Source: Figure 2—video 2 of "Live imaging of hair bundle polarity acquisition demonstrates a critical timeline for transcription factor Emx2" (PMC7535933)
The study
The authors film centrioles in nascent sensory hair cells of cultured embryonic mouse utricles (a balance organ of the inner ear), as a proxy for how hair bundle orientation is set up. Bundles in the medial and lateral utricle point in opposite directions; the lateral region expresses the transcription factor Emx2.

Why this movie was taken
It covers two control hair cells of the lateral region (Lat HC1 and Lat HC2) in an Atoh1-Cre; Rosa-tdTomato; CAG:GFP-Centrin2 explant taken at E13.5. Left panel: apical view. GFP-Centrin2 (green) marks the centrioles of all cells, neighbours included; tdTomato (magenta) marks hair cells. Right panel: reconstruction from tracking, with the mother centriole as a yellow sphere, the daughter centriole as a red sphere and tdTomato in magenta. A, anterior; M, medial; the white arrow points to the medial side. "Phase I" and "Phase II" are labels added by the authors. Z-stacks every 10 min; the clock is h:min of recording and may restart for the second cell. Scale bar 3 µm; playback 7 frames/s.

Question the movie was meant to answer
How do the two centrioles move, relative to each other and to the cell, in lateral hair cells?

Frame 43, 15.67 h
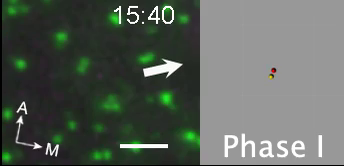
A nascent hair cell is at the start of polarising its apical surface. In a mature hair cell, the mother centriole is the basal body of the kinocilium, which sits off-centre beside the tallest stereocilia, so its position marks which way the bundle points and which deflection excites the cell. In the utricle, bundles face each other across a line of reversal, so lateral cells normally place the kinocilium on their medial side. From other work, core planar polarity proteins supply a shared tissue axis, and Emx2 reverses how lateral cells read it, through GPR156 and Gαi signalling. Centrioles offer a readout before a bundle exists: the movie asks whether mother and daughter travel together, in what order, and by what path.

At 15:40, labelled Phase I, the tracked centrioles lie close together, the daughter anterior and slightly medial to the mother, so the pair is not lined up along the medial-lateral axis. Almost no tdTomato is visible, which fits a very young cell that has accumulated little reporter after Atoh1-Cre recombination. Without that outline, I cannot judge how central the pair is within the cell. GFP-Centrin2 spots all around, several of them paired, belong largely to neighbours, probably mostly supporting cells or progenitors.

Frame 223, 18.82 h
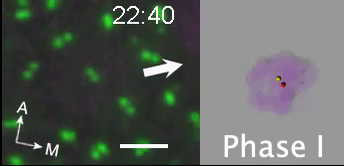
The hair cell has not yet committed its centrioles to a side: over seven hours the pair keeps turning near one place instead of travelling to an edge. The daughter swings posterior of the mother by 16:30 and lateral by 17:00, nearly overlaps it at 17:20 to 17:30, and is anterior and medial by 18:00. From 19:10 it alternates within hours between posterior-medial, anterior-medial and anterior, opening to about 0.7 µm at 21:00 between near overlaps at 20:20 and 21:30, and is posterior and medial again at 22:40. The GFP-Centrin2 doublet tilts to match. The overlaps suggest that the centrioles sometimes pass each other, one above the other in depth, as well as swivelling.

The tdTomato reporter gives an outline by 22:00 to 22:40, after only scraps before; it probably accumulated gradually and crossed the rendering threshold. Within that outline the pair sits near the apical centre, which fits Phase I as a stage before directed migration. I suspect the centrioles are loosely held by balanced microtubule forces, without a strong cortical pull yet. The daughter is clearly lateral only around 17:00 to 17:50 and briefly near 21:20, so the turning may already be slightly biased to the medial side, but no direction lasts more than about an hour.

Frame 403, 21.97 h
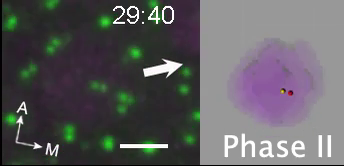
The hair cell has broken its symmetry: the daughter centriole moves out toward the medial side while the mother stays near the apical centre. Turning continues at first, as the daughter swings anterior of the mother at 23:50, so its earlier posterior-medial position was not a settled bias. From about 24:20, where the Phase II label begins, it stays on the medial side almost without exception, anterior-medial on average until 27:40. The gap widens from about 0.5 µm to 0.9 µm by 26:10 and peaks just above 1.1 µm around 26:50 to 27:30, then the pair closes to about 0.5 µm by 29:40, just medial of centre.

That closure combines partial return of the daughter with a small medial shift of the mother, so neither has settled at the medial edge. Loosening of the link between centrioles probably lets medial cortical pulling, perhaps by dynein on microtubules, act on the daughter first. Some neighbouring pairs also separate, so the sustained medial direction is the more telling sign. The tdTomato outline broadens, from cell growth, reporter accumulation or both, making edge distances uncertain.

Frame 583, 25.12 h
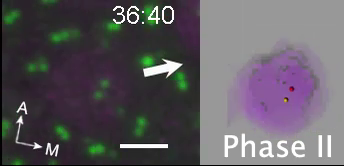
The hair cell keeps its daughter centriole on the medial side and its mother centriole now begins to follow. The closure at 29:40 was transient: by 30:50 the daughter is again 0.8 to 0.9 µm from the mother, and it keeps this lead, narrowing slightly, through 34:50. Meanwhile the mother shifts medially by about 0.4 µm, mostly between 30:00 and 31:30, and stays there; neighbouring centrioles show no matching drift. By 35:30 it sits roughly 0.4 to 0.6 µm medial of the centre of the tdTomato-filled cell, which is about 3 µm in radius.

The order is therefore daughter first, then a small step by the future basal body. This fits a medial cortical pull that acts on the daughter and probably drags the mother through a link or catches its microtubules later. From 35:10 the daughter swings anterior, and by 36:40 it has only a small medial lead, although the gap stays near 0.75 µm and the mother does not slip back, so the pull on the daughter lapses or shifts. A neighbouring pair shows a similar gap but keeps turning, so separation alone does not mark polarity; prolonged medial bias and the mother's step are better evidence.

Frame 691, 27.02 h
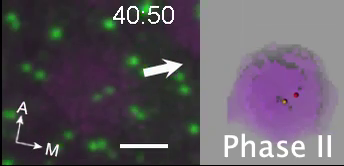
The hair cell loses and then regains its daughter centriole's medial lead, so the pull toward the medial side looks biased but not yet locked. The swing noted at 36:40 first deepens: the pair tightens to about 0.5 µm at 37:20, and by 38:00 the daughter lies almost directly anterior of the mother. By 38:50 it has moved out again, anterior and medial, but it rocks back to anterior at 39:10 and again at 40:00 between its more medial positions. It ends at 40:50 about equally anterior and medial, with the gap back near 0.8 µm.

The mother neither advances nor retreats in this interval; it keeps the modest medial offset it gained earlier, roughly 0.3 to 0.5 µm from the centre of the tdTomato-filled cell. Because the daughter rocks around a nearly fixed mother, the mother is probably held by balanced microtubule forces or its own anchoring, while cortical capture of the daughter's microtubules lapses and resumes. Neighbouring pairs also turn, close and separate, so some of this is general centriole motility; the daughter's repeated return to the medial side is what suggests a directional cue.

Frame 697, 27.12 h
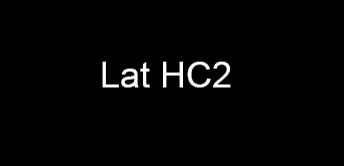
The first lateral hair cell's record ends here, before its polarity is settled, and this title card introduces a second cell, Lat HC2, so no biological change is visible in the interval. Lat HC1 was last seen at 40:50 with its daughter centriole about 0.8 µm from the mother, about equally medial and anterior of it, and with the mother only slightly medial of the apical centre. The cell thus showed a daughter-first medial bias and a small later step by the mother, but not the mother's arrival at the medial edge, where the kinocilium would be expected in a mature lateral cell. That later step probably comes after the recorded window, though slowed maturation in the explant could also explain its absence.

Lat HC2 tests whether this order is a lateral hair-cell behaviour or one cell's wandering. A similar turning phase followed by a sustained medial lead of the daughter would support a shared directional cue; leads in varied directions would favour general centriole motility.

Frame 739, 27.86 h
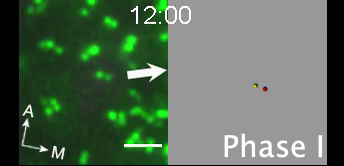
The second lateral hair cell enters the record very young, and its daughter centriole already happens to lie on the medial side of the mother. At 12:00, on a clock that has restarted for this cell, the tracked pair is about 0.8 µm apart and nearly parallel to the medial-lateral axis, with the daughter only slightly posterior. Lat HC1 began differently, its daughter mainly anterior.

The authors still label this Phase I, and a single time point cannot tell a directed pull from a chance position during turning. The gap matches the one Lat HC1 had at the end of its record, so neither separation nor a momentary medial lead is enough to show polarisation; persistence has to decide it. Almost no tdTomato is visible, probably because little reporter has accumulated since Atoh1-Cre recombination, so I cannot judge whether the mother is central. If this is undirected motility, the daughter should soon swing away from the medial side.

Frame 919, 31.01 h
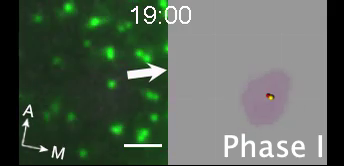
The second hair cell keeps its centrioles in an undirected turning state, so the daughter's medial lead at 12:00 was not a commitment. By 13:10 the daughter lies posterior and medial of the mother, and the two nearly overlap by 13:40. It reappears anterior at 14:00, overlaps again at 14:20, then springs out to about 1 µm anterior-medial at 15:00 and stays anterior to anterior-medial until 16:40, with the gap near 0.8 µm. The lead then collapses through near overlap, and from 18:10 to 19:00 the daughter is slightly lateral. The daughter thus changes sides mainly by passing through overlap, not by a steady circuit, and a wide gap can open in Phase I without holding.

The tdTomato outline emerges from 15:20, and the pair sits near the apical centre within it. Both centrioles shift medially by roughly 1.5 to 2 µm between 14:30 and 19:00, but neighbouring pairs move about 0.8 µm the same way, so drift covers only about half; the young outline is too faint to tell whether the rest is centriole travel or the cell's own movement. As in Lat HC1's Phase I, balanced microtubule forces probably keep the pair central while the daughter roams, without sustained cortical capture.

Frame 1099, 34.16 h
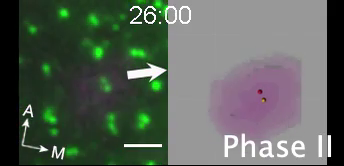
The second hair cell gives its daughter centriole a weak medial bias for about four hours and then loses it, so any directional pull is still too weak to hold. After the near overlap at 19:00, the daughter sits anterior-lateral until 19:50 and reaches the medial side by 20:20, with repeated near overlaps until 22:10. The gap widens to about 0.7 µm by 23:40, in the labelled Phase II, with the daughter anterior and medial. The pair then snaps together to under 0.3 µm at 24:20 to 24:30 and reopens with the daughter anterior at 24:50 and anterior-lateral by 26:00.

The pair therefore still closes and changes direction after it first loosens, and Phase II here lacks the prolonged medial lead seen in Lat HC1. The mother gains no net medial distance on neighbouring centrioles, although by 25:00 it sits roughly 0.5 µm medial of the tdTomato centre; the tdTomato outline is cut off medially, so that offset is uncertain. Cortical capture of the daughter's microtubules probably starts and lapses; general motility, also evident in neighbouring pairs, could explain the swing too. The outline enlarges, probably partly from reporter accumulation.

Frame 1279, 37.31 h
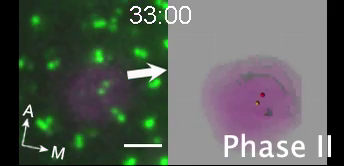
The second hair cell still gives no sustained medial lead to its daughter centriole, but the daughter has changed from roaming around the mother to rocking back and forth anterior of it. From 26:00 to 33:00 the daughter remains anterior, first leaning lateral, then leaning medial from 30:20, back by 31:50 and medial again at 33:00. The pair tightens to under 0.5 µm between 27:20 and 28:20, almost overlapping at 27:30, then reopens to about 0.8 µm, with two well-resolved GFP-Centrin2 spots.

The mother holds still until about 31:00 and then slides posteriorly by roughly half a micrometre by 33:00. Neighbouring centrioles barely move meanwhile, so this is not simply drift, but it is not a medial advance either. Restricted swinging suggests that some of the daughter's microtubules now engage the anterior or anterior-medial cortex, without a pull strong enough to bring it outward; a stiffer link between centrioles or chance could also confine it. The stronger tdTomato signal probably reflects continued reporter accumulation. As in Lat HC1, separation precedes any large mother migration, but this cell's medial lead remains intermittent.

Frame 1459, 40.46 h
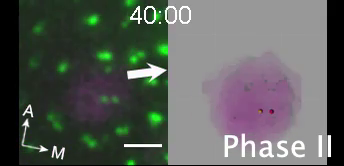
The second hair cell regains a clear medial lead for its daughter centriole, but only at the end, after six more hours in the anterior to anterior-medial sector. From 34:10 the daughter rocks between directly anterior of the mother and anterior-medial, never crossing posterior. Between 38:50 and 40:00 it swings about 70° to lie almost directly medial. The gap grows slowly from about 0.8 µm to a peak near 1.1 µm around 37:00 to 37:20, then settles at 0.8 to 0.9 µm, so the final swing changes the daughter's direction without drawing it farther out.

This strengthens the case that Lat HC2 confines its daughter rather than letting it circle freely, and cortical capture of its microtubules probably shifted from anterior toward medial. A single time point cannot show persistence, though, since earlier medial leads lapsed. The mother moves posteriorly by roughly 0.6 µm overall, mostly before 36:00 and more than neighbouring centrioles do, while its slight medial shift is no larger than theirs. The future basal body therefore still shows no convincing medial migration in this interval, although it sits roughly half a micrometre medial of the centre of the tdTomato-filled cell, with the daughter about 1 µm medial.

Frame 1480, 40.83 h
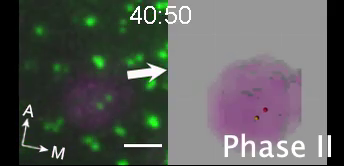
The second hair cell loosens its daughter centriole's alignment with the medial axis, so the swing seen at 40:00 was not a lock. The daughter turns about 45° back toward anterior, mostly by 40:30, then holds anterior-medial of the mother through 40:50. The gap stays near 0.8–0.9 µm, so the pair turns without being pulled farther apart.

Allowing for the slight lateral-posterior drift of neighbouring centrioles, the daughter moves anterior-lateral while the mother moves posterior by about 0.4 µm. The pair thus pivots roughly about its midpoint, so the mother is not firmly anchored. A balanced microtubule network probably lets both centrioles shift while a loose link sets their spacing. The neighbouring pair just anterior turns the opposite way, so tissue rotation is not the cause.

Like Lat HC1, this cell has the daughter leading, more intermittently, with the mother only slightly medial of the cell centre. Neither record shows the future basal body reaching the medial edge.

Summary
A hair cell's mother centriole becomes the basal body of the kinocilium, so its final position sets bundle direction; in mature lateral cells it normally lies on the medial side. Both nascent cells first keep their centrioles mostly close, about 0.5 µm apart, turning and overlapping without lasting direction. In Lat HC1 (15:40–24:10) this happens near the apical centre. From about 24:20 the daughter takes a long medial to anterior-medial lead of up to about 1.1 µm, weakened by closure at 29:40 and an anterior swing near 38:00, then partly regained by 40:50. Its mother follows by a small step of about 0.4 µm, mostly at 30:00–31:30, that neighbours do not share. In Lat HC2 the daughter moves between medial, posterior, anterior and lateral positions, with a passing gap of about 1 µm at 15:00. After 24:50 it stays in an anterior sector that drifts from slightly lateral to anterior-medial, reaching nearly straight medial at 40:00 before relaxing. The tdTomato signal rises as both cells mature. Neither mother reaches the medial edge. Balanced microtubule forces, later biased by intermittent cortical capture of the daughter's microtubules, could explain this, but no force or microtubule was imaged.

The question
The movie answers partly. Relative to each other, the centrioles exchange position often, then separate to roughly 0.7–1.1 µm with the daughter tending to lead medially. Lat HC1 shows this best, from 24:20 through 34:50, with closure at 29:40 and an anterior swing from 35:10. Lat HC2 supports it weakly: the daughter is anterior-lateral at 26:00, medial only around 40:00, and anterior-medial at 40:50. Relative to the cell, Lat HC1's mother moves from the centre to roughly 0.3–0.5 µm medial of it after the daughter has led, a partial follow in a cell about 3 µm in radius. Lat HC2's mother also ends roughly 0.5 µm medial of the tdTomato centre, but does not gain on its neighbours medially; its clearest shift is posterior. Imperfect tdTomato outlines, tissue drift and a sample of two cells limit the conclusion.

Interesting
1. Centriole spacing widens from about 0.5 µm to 0.7–1.1 µm, yet in Lat HC2 it still collapses below 0.3 µm at 24:20 and 27:30, and the pair pivots about its midpoint at 40:00–40:50. A slack or elastic link may cap the distance while microtubules set direction; in other cells rootletin filaments anchored by CEP250 form such a link (PMC4441491). Moderately sure of the pattern, unsure of the link; deplete rootletin or CEP250, or laser-ablate one centriole.

2. Lat HC2's daughter occupies an anterior sector for about 15 hours before turning medial. Its local polarity axis could be tilted, or its cue might mature late. Low confidence from one cell; track many cells with live core-polarity or Gαi reporters, and compare Emx2 and Gpr156 mutants.

3. Lat HC1's mother steps medially only after hours of daughter lead, and neighbouring pairs also turn and separate without such a step, so hair cells may add direction to motility shared across the epithelium, with the daughter perhaps towing the mother. Fairly sure of the step and the motility, unsure of the towing; cut the link or ablate the daughter during its lead, and track tdTomato-negative pairs after drift correction.

